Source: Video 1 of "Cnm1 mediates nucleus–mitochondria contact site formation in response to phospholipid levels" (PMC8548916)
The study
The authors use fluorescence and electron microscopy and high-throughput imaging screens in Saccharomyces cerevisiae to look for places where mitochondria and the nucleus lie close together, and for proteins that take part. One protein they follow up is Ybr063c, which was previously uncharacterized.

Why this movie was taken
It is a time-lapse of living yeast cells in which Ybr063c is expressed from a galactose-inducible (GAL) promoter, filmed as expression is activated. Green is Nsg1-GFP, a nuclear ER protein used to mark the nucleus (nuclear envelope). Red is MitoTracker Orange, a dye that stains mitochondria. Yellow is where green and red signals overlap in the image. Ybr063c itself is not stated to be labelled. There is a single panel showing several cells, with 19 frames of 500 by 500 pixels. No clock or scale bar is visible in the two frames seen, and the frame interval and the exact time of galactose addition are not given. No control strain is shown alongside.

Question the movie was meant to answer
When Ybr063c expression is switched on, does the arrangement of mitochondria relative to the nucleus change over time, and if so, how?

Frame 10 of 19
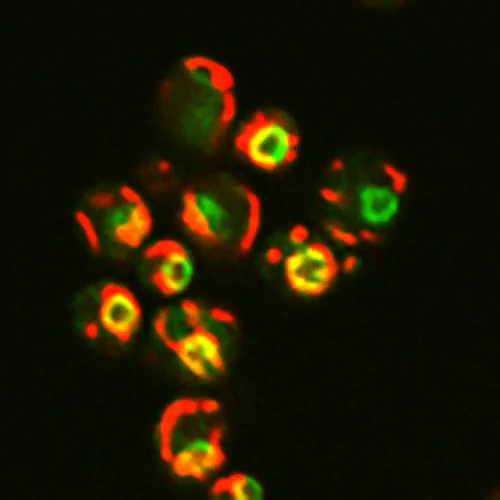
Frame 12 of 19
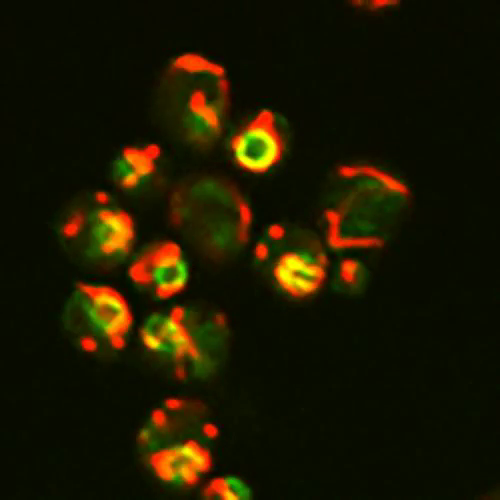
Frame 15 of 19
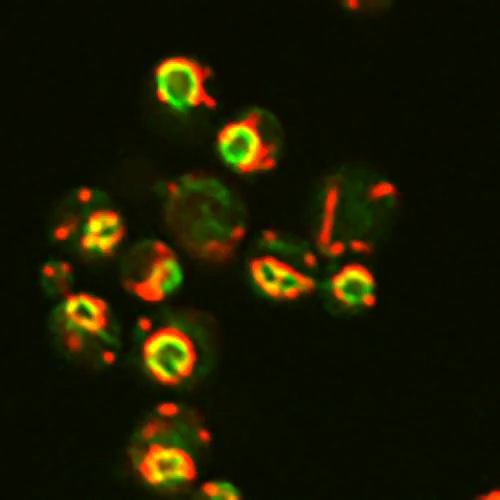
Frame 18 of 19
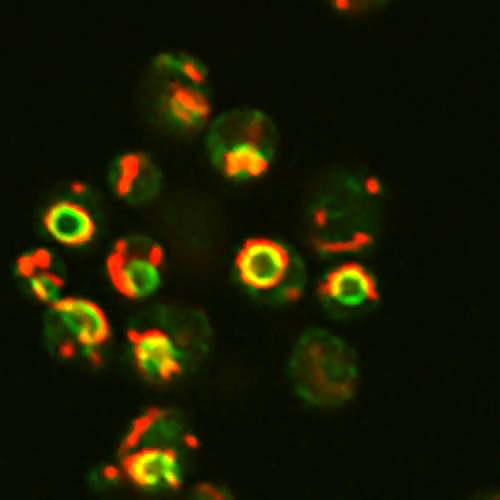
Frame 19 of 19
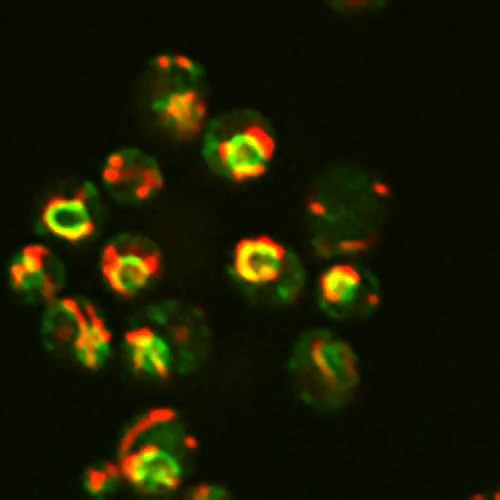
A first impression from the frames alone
One nucleus loses most of an established mitochondrial coat and then regains it. Frames: mitochondria hug one side of this nucleus from about frame 8 and cover nearly the whole rim at frame 14. At frame 16 the Nsg1-GFP ring is sharp and mostly bare, with mitochondria on one flank. At frame 17 separate mitochondrial pieces sit away from the blurred nucleus, and by frame 19 they overlap most of the ring again. The late coat is therefore a recovery, not the first slow gain described in note 8. Inference: attachment can be lost while Ybr063c is presumably still induced. Possible causes are motor pulling, fission, a cell-cycle change, or loss of the mitochondrial partner (Tom70 in other work). Rotation of a one-sided coat in depth is the main alternative.

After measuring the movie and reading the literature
A mitochondrial coat seems to leave and return
In one yeast cell the mitochondria covering the rim of the nucleus mostly disappear from a two-dimensional image and then return, but the images cannot tell whether they let go of the nucleus or only moved out of the imaged plane.

When Ybr063c (Cnm1) is induced, mitochondria gather on the nuclear envelope. In one small central cell the coat appears to be lost and regained. What cannot be done comes first: the contact area was not imaged in three dimensions, Cnm1 and Tom70 are not labelled, there is no clock, control or second movie, and the event is seen in 1 of 6 tracked nuclei.

What is seen is a real change in the image. The fraction of the green nuclear rim carrying mitochondrial signal is 0.65-0.85 in frames 8-14, 0.58 in frame 15, 0.22 in frame 16, 0.29 in frame 18 and 0.96 in frame 19. It holds at several thresholds. It is unusual: among focused frames of five other coated nuclei, 0 of 40 values fall below 0.35. Three parts of the first description need trimming. Frame 17 is out of focus and cannot be read. The rim is never wholly bare when resolved, since one flank remains covered. The recovery at frame 19 is inflated by mitochondrial signal over the nucleus itself.

Why it happens is not settled. My leading reading, at about 50%, is that an uneven coat tilted or moved relative to the imaged plane. Mitochondrial signal crosses the face of the nucleus in frame 15, the nucleus then leaves focus in frame 17, and bright signal in the whole cell falls from 1491 to 540 pixels between frames 14 and 16 with no gain away from the rim in that interval. A simulated band-like coat can look rich or poor depending on tilt.

Several measurements go the other way. Frame 16 is a sharp, nearly full-size ring whose interior is dark. From frame 15 to frame 18, bright mitochondria away from the rim increase (495 to 826 pixels) while those near it decrease. Other nuclei never show such a low value. A wide one-sided cap could not produce it by rotation alone. Dim red is as high in frame 19 as in frame 16, so it does not prove loss of focus. I therefore give true partial detachment about one chance in three. Motor pulling, fission, cell cycle and Tom70 loss are untested.

The paper uses this movie only to argue that mitochondria adhere after random contact. I viewed all main and supplementary figures; none shows this time course. Its closest statement is that clustering is reduced in stationary phase despite overexpressed Cnm1. What would be new is loss and regain on one living nucleus, and that remains unproved. Literature searches found no match.

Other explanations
1. True partial detachment and reattachment, about 33%. For: sharp near-equatorial ring at f16 with 0.22 coverage, again 0.29 at f18; outlier against 40 focused observations of other nuclei; off-rim bright red rises f15-18; dark ring interior at f16 and f18. Against: no off-rim gain at the actual step of loss (f15-16: 495 to 450 px), persistent flank, f17 out of focus, f19 contaminated by interior red, one cell.
2. Withdrawal of the outer mass of mitochondria (motor transport, fission or budding) that drags part of the coat, about 15%. For: off-rim red falls first, f14-15. Against: nothing marks motors, fission or cycle stage, and I saw no bud on this cell by eye (untested).
3. Bleaching, splice or threshold effect, about 2%. Against: checks.
Loss of Tom70 or of Cnm1 is untested: neither is labelled.

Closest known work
Nearest opened: PMC8548916 (source). Same: Cnm1 overexpression with incomplete or reduced coats, static, including in stationary phase. Left as new, if real: loss and regain on one living nucleus.
PMC9623421 (opened by keyword): review retelling Cnm1/Tom70; nothing on detachment in the passages returned.
PMC5766657 (opened by keyword): review of yeast mitochondrial tethers; mmr1 temperature-sensitive cells release mitochondria from the bud tip; different site and cause.
PMC9010424 (not opened, a check abstract opening): release from actin-myosin machinery in the bud through Mmr1 degradation.
PMC13419819 (not opened): stress-induced perinuclear clustering.
Seven title/abstract searches found no matching event; weak evidence of absence.

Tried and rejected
Bleaching, repeated frames, threshold dependence: rejected as causes of the dip. Cell-mask size: trends hold at 24-30 px. 'The lost coat does not reappear in plane': true only for f14-16; weakened because off-rim bright red rises f15-18. 'Dim red marks out-of-focus mitochondria': not reliable, since f19 is also high. 'Ordinary fluctuation seen in all nuclei': rejected, 0 of 40 other focused observations fall below 0.35. Rigid one-sided wide cap turning: fails in simulation. Ring fits on defocused nuclei were not used (f7, f17; upper-right cell f16-18). Starting centres were hand-placed, and neighbour coverage uses the same threshold.

